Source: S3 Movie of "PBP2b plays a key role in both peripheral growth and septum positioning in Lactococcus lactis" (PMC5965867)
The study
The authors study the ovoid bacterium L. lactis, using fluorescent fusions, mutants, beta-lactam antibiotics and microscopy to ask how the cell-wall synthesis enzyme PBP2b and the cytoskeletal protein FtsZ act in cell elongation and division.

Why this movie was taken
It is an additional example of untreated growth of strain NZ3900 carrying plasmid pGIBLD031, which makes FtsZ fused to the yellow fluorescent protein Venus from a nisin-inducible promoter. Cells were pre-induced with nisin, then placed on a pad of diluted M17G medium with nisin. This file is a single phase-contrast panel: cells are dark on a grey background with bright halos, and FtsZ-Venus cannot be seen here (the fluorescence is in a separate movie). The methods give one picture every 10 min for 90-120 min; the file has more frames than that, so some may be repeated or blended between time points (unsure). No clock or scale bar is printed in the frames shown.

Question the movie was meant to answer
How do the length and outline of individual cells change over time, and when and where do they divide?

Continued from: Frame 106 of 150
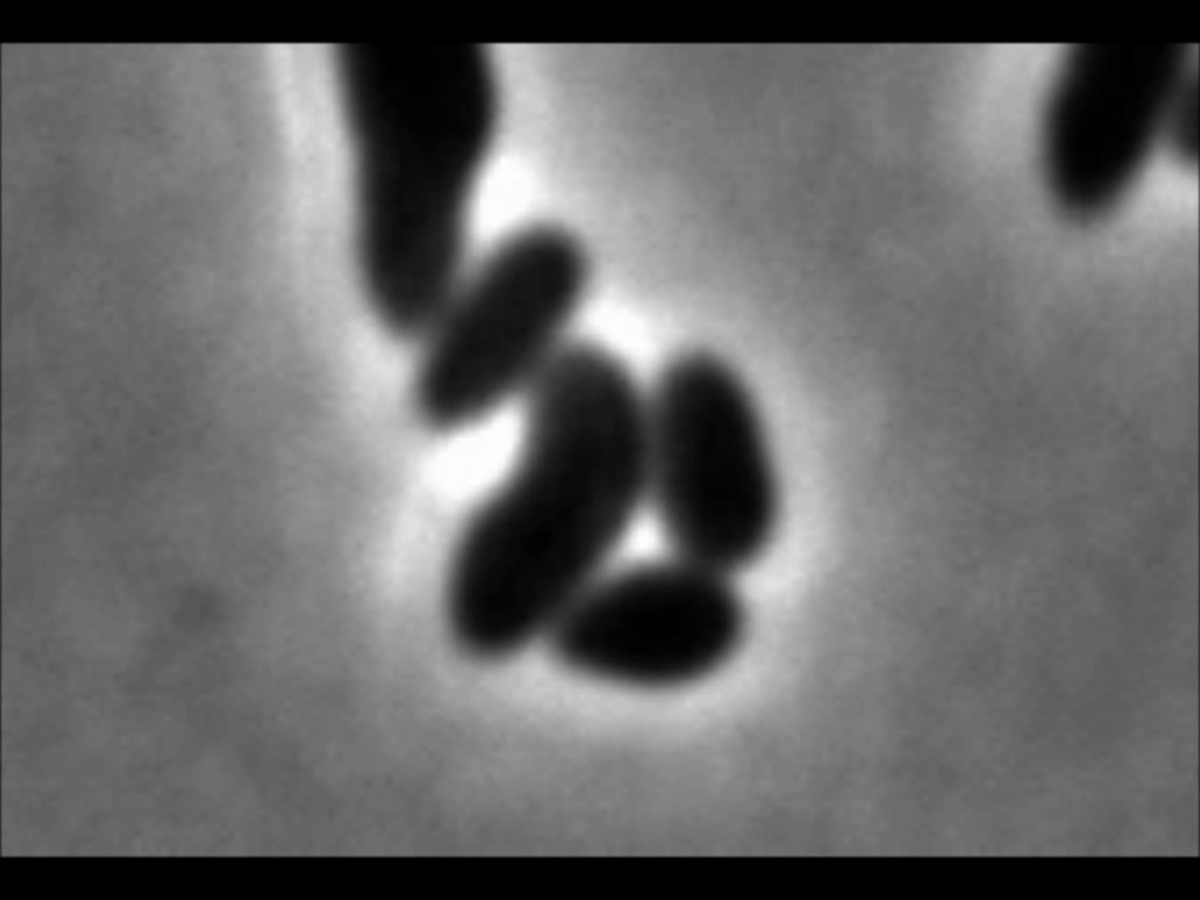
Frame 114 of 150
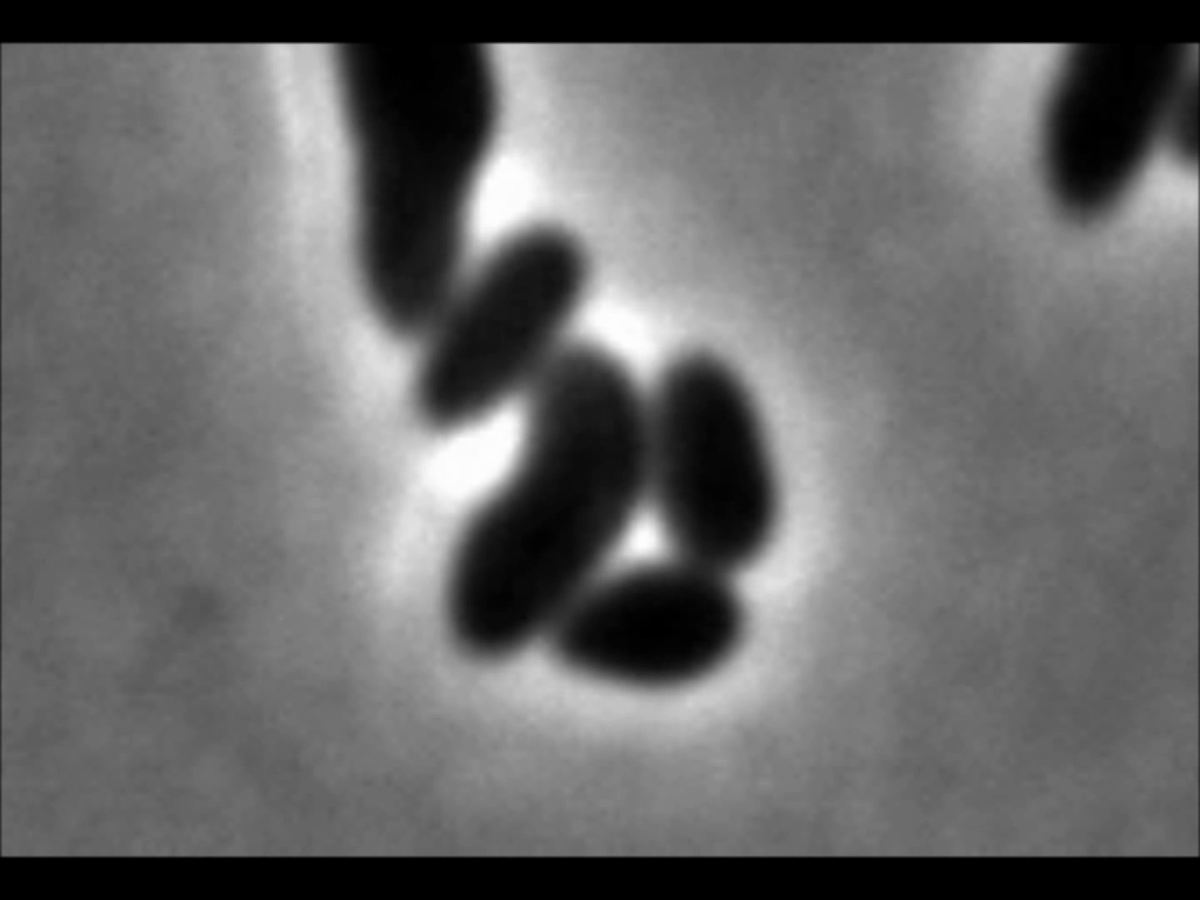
The cells have not visibly changed: the partner keeps its one-sided indentation and bend, the daughters still touch at the fold, and the club-shaped cell's dent is no deeper. This is almost certainly one time point held on screen, so whether the partner's indentation is an early septum or passive bending stays open.

The held picture does qualify the claim that the daughters are nearly equal. The outer daughter, folded against the partner's far end, now looks about 15% shorter than the inner one and slightly wider. Division may have been less symmetrical than the outlines suggested, or the inner daughter may be elongating faster. Equally, the fold may have tilted the outer daughter, shortening its projection, so this is not firm evidence of unequal growth.

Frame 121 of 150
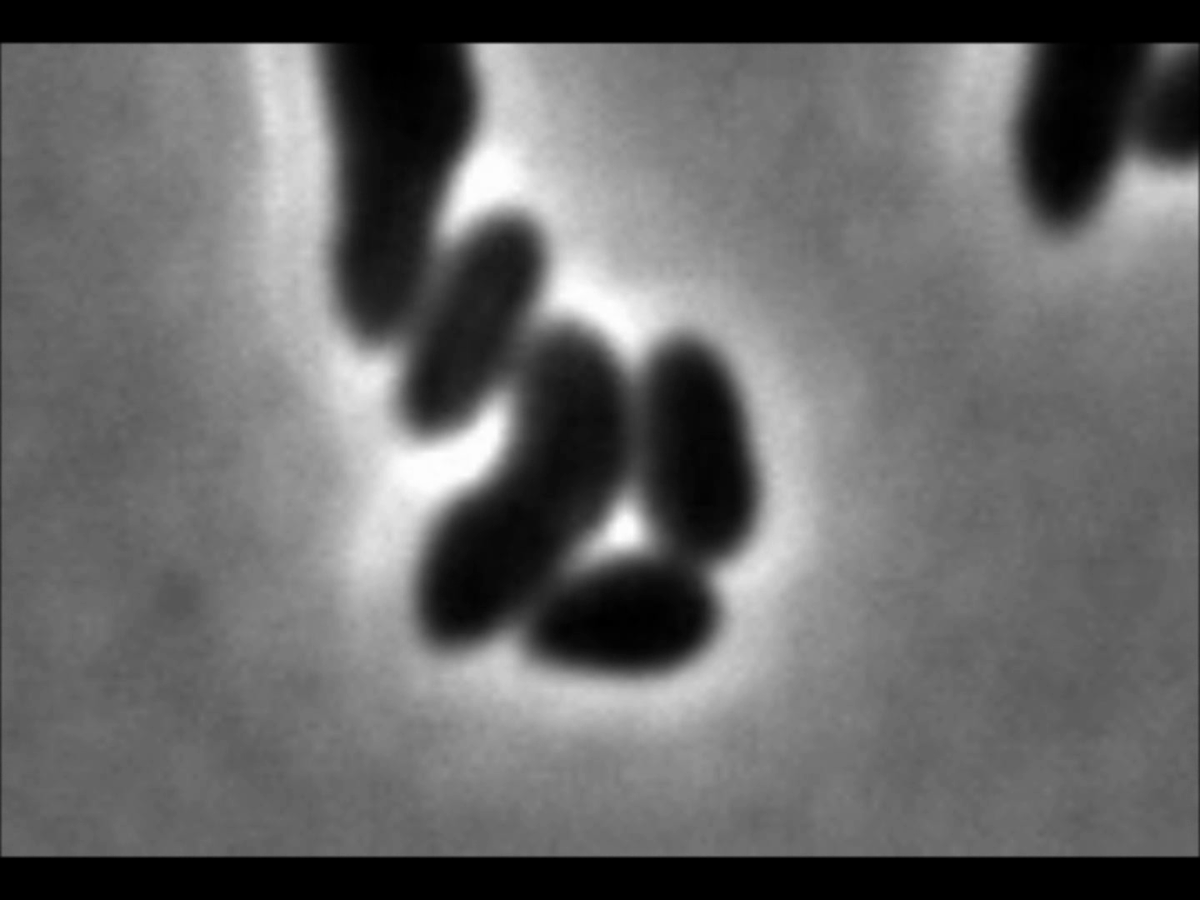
The partner's indentation is deeper, and its body is more sharply bent there, over what is probably one more 10-min step. The bend is now about a quarter narrower than the cell's two halves, against about 15% before, while the cell lengthens by about 8%. Progressive narrowing at one place makes a young septum likely, and FtsZ-Venus in the companion fluorescence movie still lies close to the bend. The opposite flank shows only a slight flattening rather than a matching notch, so crowding may add to the bend.

The inner daughter lengthens by about 6%, the outer by about 4% and the short cell by about 3%. Over the last two steps the inner daughter has gained about 12% and the outer only about 2%, so the inner one may indeed be elongating faster, although tilt of the folded outer cell could hide some growth. They still touch at the fold, and neither shows a waist.

Allowing for stage drift, the club-shaped cell's tip has advanced again, and the short cell has swivelled another 10 degrees or so, aligning more with its neighbours. Growth pushing through contacts probably packs these cells side by side. The club's dent is clearer, but still not a deep constriction.

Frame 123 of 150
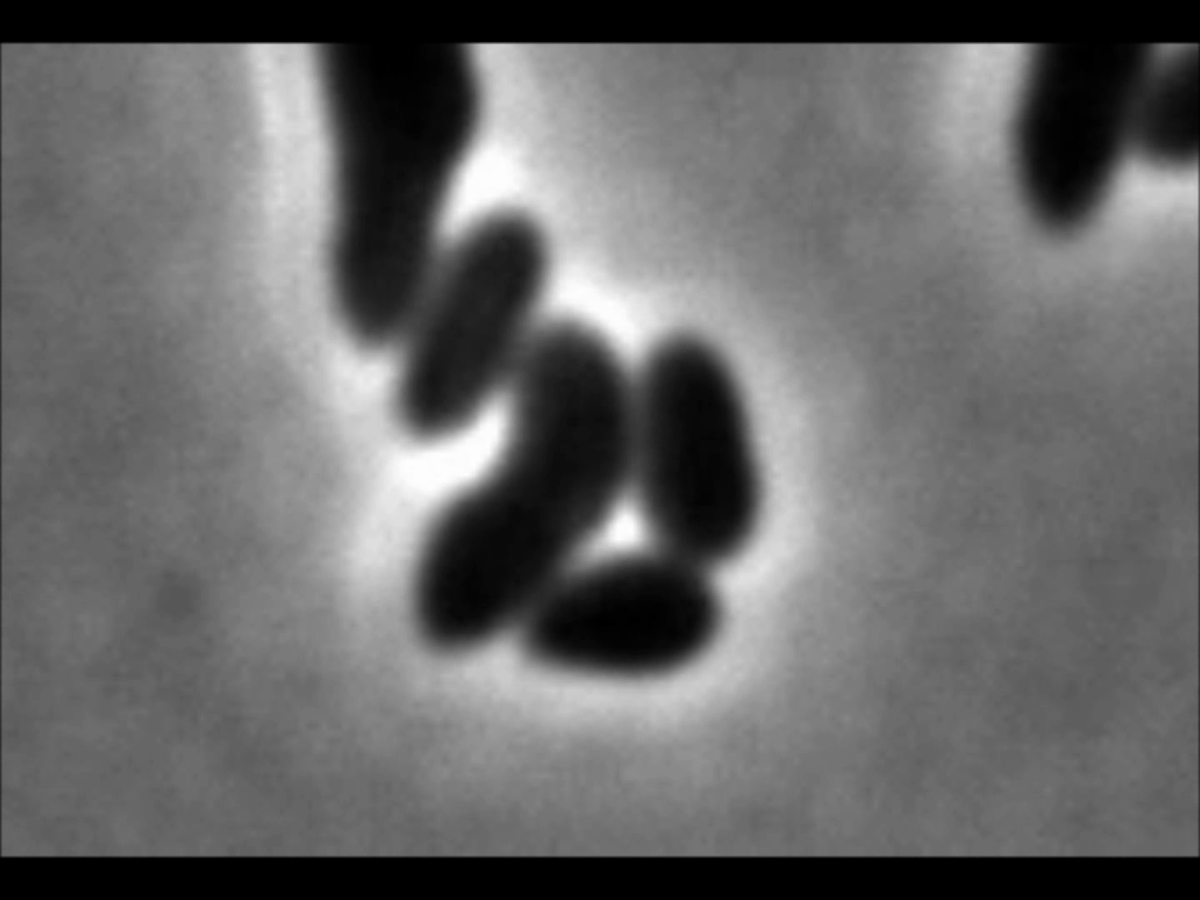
The cells have not visibly changed: the partner keeps its one-sided indentation and bend, the daughters still touch at the fold, and no cell has lengthened or turned. This is almost certainly one time point held on screen, so it cannot show whether the partner's bend is a young septum.

The held picture does bear on the outer daughter's shape. Its old pole, lying against the partner's far end, is again clearly tapered, while its new pole at the fold is broad and blunt. I had weakened the idea of an inherited tip when that pole looked blunter around frame 76. The taper's return after the cell swung round makes a passing roll or focus effect the likelier cause of that blunting. It fits an old pole whose wall is little remodelled while new wall is added elsewhere, though pressure from the partner could also help shape it.

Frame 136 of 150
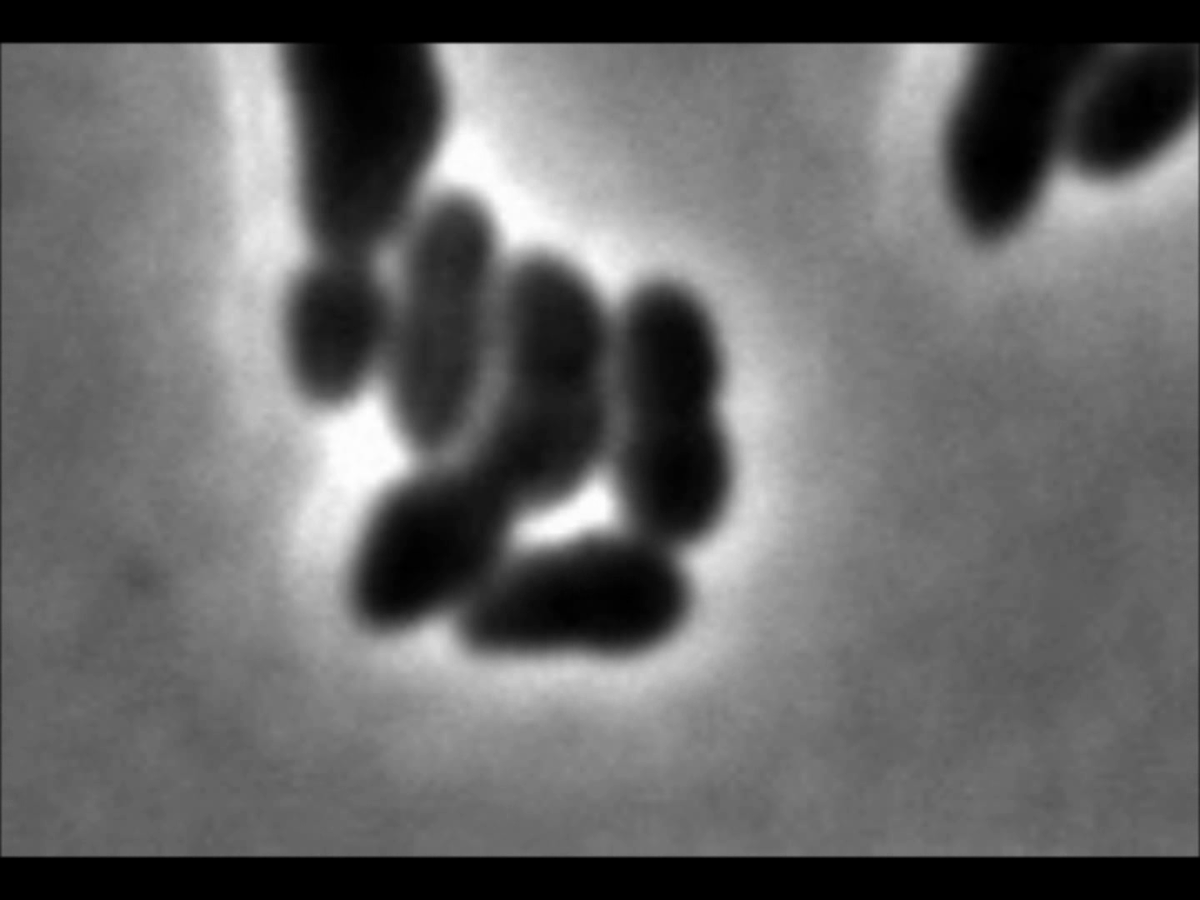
Division is now advancing in several cells at once. The club-shaped cell has pinched at about its old dent, leaving a short ovoid cell, about 1.4 times as long as wide, joined by a narrow link to a much bulkier body. This confirms that the dent was a division site, placed well toward the tapered end of a long cell. In the companion fluorescence movie an FtsZ-Venus band has sat near this dent since the start, with at least one more band further along the cell, so the long cell probably carries several division sites.

The partner's bend has become a narrow neck, less than half the cell width, so it was a young septum rather than crowding alone. Its upper half has a shallow second waist with an FtsZ-Venus band across it, and the inner daughter is notched near midcell on its free flank while still touching its sister, which is faintly indented. These are probable early septa of a second round that starts before the first daughters part.

The short cell has lengthened by over 10%, the inner and outer daughters by nearly 20% each, and the partner by about a third along its curve, perhaps partly by flattening. Since every cell jumps, and the first constriction took about 40 min, this gap is probably longer than 10 min; faster growth is also possible. Sharper focus cannot explain such deep narrowing. The short cell has turned alongside its neighbours and has no clear waist.

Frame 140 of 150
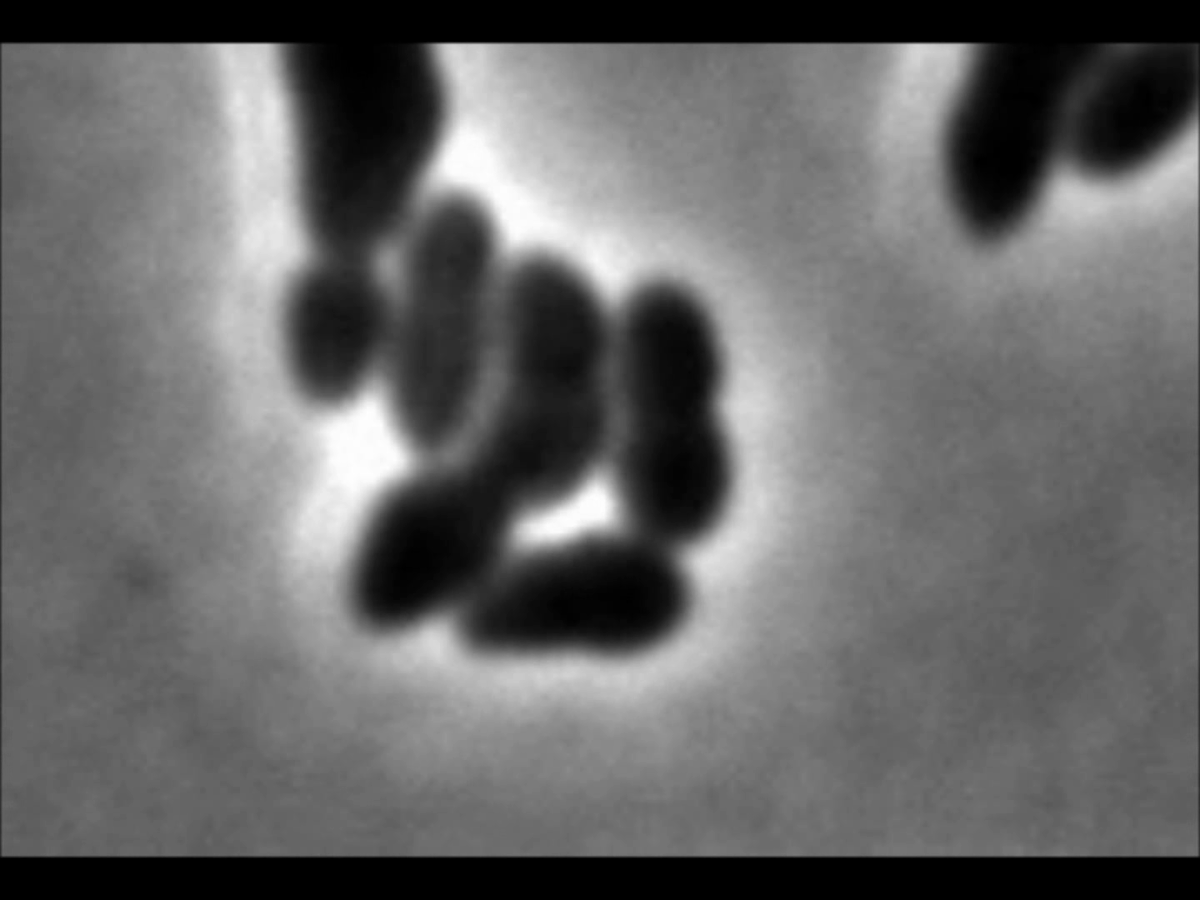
The cells have not visibly changed: the club-shaped cell's small end-daughter is still linked to the bulky body, the partner keeps its neck, and the folded daughters still touch. This is almost certainly one time point held on screen, so it gives no rate for any of these constrictions.

The held picture does allow a rough cycle time. The mother's two-sided notch appeared in one time point and the inner daughter's notch eight pictures later, so one notch-to-notch cycle would take about 80 min if every step were 10 min. That is shorter than the two-hour length doubling I estimated, which fits a longer last gap, though daughters dividing at a shorter length could also explain it.

A smooth outline does not mean an idle division machinery. The short cell still has no clear waist, yet the companion fluorescence movie shows its single midcell FtsZ-Venus band replaced by two separate bands, the same change the first dividing cell went through as it constricted. In pneumococcus, FtsZ likewise moves out to the daughters' future division sites before the old septum is complete (PMC8687745). The short cell is therefore probably well into division, with its constriction hidden by crowding, tilt or focus, or still shallow.

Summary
*Lactococcus lactis* grows by adding peptidoglycan near midcell. In ovococci, FtsZ organises this: peripheral synthesis lengthens the cell, while septal synthesis divides it. The timings below assume ten pictures 10 min apart.

The cell on the right of the V-shaped pair showed a two-sided midcell notch by frame 16 (10 min). Its waist was under two-thirds of the cell width at frame 46 (30 min), about one-third at frame 61 (40 min) and a thin link at frame 76 (50 min). Its daughters folded to near a right angle by frame 91 (60 min), still touching. The cell kept lengthening throughout constriction.

Its partner bent and narrowed from frame 106 (70 min) and was necked by frame 136 (90 min or later). By then the club-shaped cell had also pinched at its old dent, leaving a short ovoid end cell still linked to it, and the inner daughter was notched again. The short ovoid cell became about 1.5 times longer without a clear waist. The mother plus daughters reached about 1.7 times the starting length, suggesting doubling in roughly two hours, or longer if the last gap exceeds 10 min. No pair separated cleanly.

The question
The movie answers it partly. Cells lengthen by roughly 2-12% per step, varying between cells and steps, with little widening, and the dividing cell continues to lengthen while constricting (frames 31-76). Division near midcell is clearest in the right-hand cell (frames 16-91), taking about 40 min from shallow notch to thin link. The partner necks near its middle by frame 136, whereas the club-shaped cell pinches toward its tapered end.

The companion fluorescence movie (S4) shows the same cells in ten matching pictures and adds what outlines cannot. In the right-hand cell FtsZ-Venus formed three bands at frame 31, one at the constriction and one in each future daughter; by frame 46 the central band had gone, while the waist was still over half the cell width. FtsZ thus moved to the next division sites well before the daughters were pinched apart. The same three-band stage, and loss of FtsZ from the septum before septation is complete, are known in pneumococcus (PMC6386697, PMC8687745).

Timing is limited by the probable 10-min sampling, repeated frames, and a last step that may be longer. The club-shaped cell's total length is unknown after the first picture because its far end leaves the field. Outlines cannot show septum closure or PBP2b activity, and there is no comparison strain.

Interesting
1. The club-shaped cell's off-centre dent stayed shallow for over an hour (frames 16-121), then pinched to leave a short ovoid end cell. In S4 a strong FtsZ-Venus band lay near this site from the start, with at least one more band further along the cell. The site was therefore probably marked early and slow to constrict, in a long cell carrying several division sites. Extra FtsZ could contribute, but that is a guess from one cell. DNA staining and nisin titration would test it.

2. The joined daughters turned sharply between frames 76 and 91. Uneven splitting of the septal wall could make a hinge, and stored stress could snap it, but slow pushing by neighbours would look the same. I am fairly sure of the hinge and unsure of its speed. Second-scale imaging, wall labels and a mutant lacking the hydrolase AcmA, which helps separate *L. lactis* cells (PMC3738550), would help.

3. The short cell became slimmer and paler while lengthening without a clear waist (frames 37-140). Yet its single midcell FtsZ-Venus band became two separate bands by frame 91 in S4, as in the first dividing cell, so it is probably not late to start dividing. Crowding halos or tilt may hide its constriction, or the septum may lag behind FtsZ. I am fairly sure of the band splitting and unsure why no waist shows; membrane or wall labels and focal stacks of isolated cells would test it.

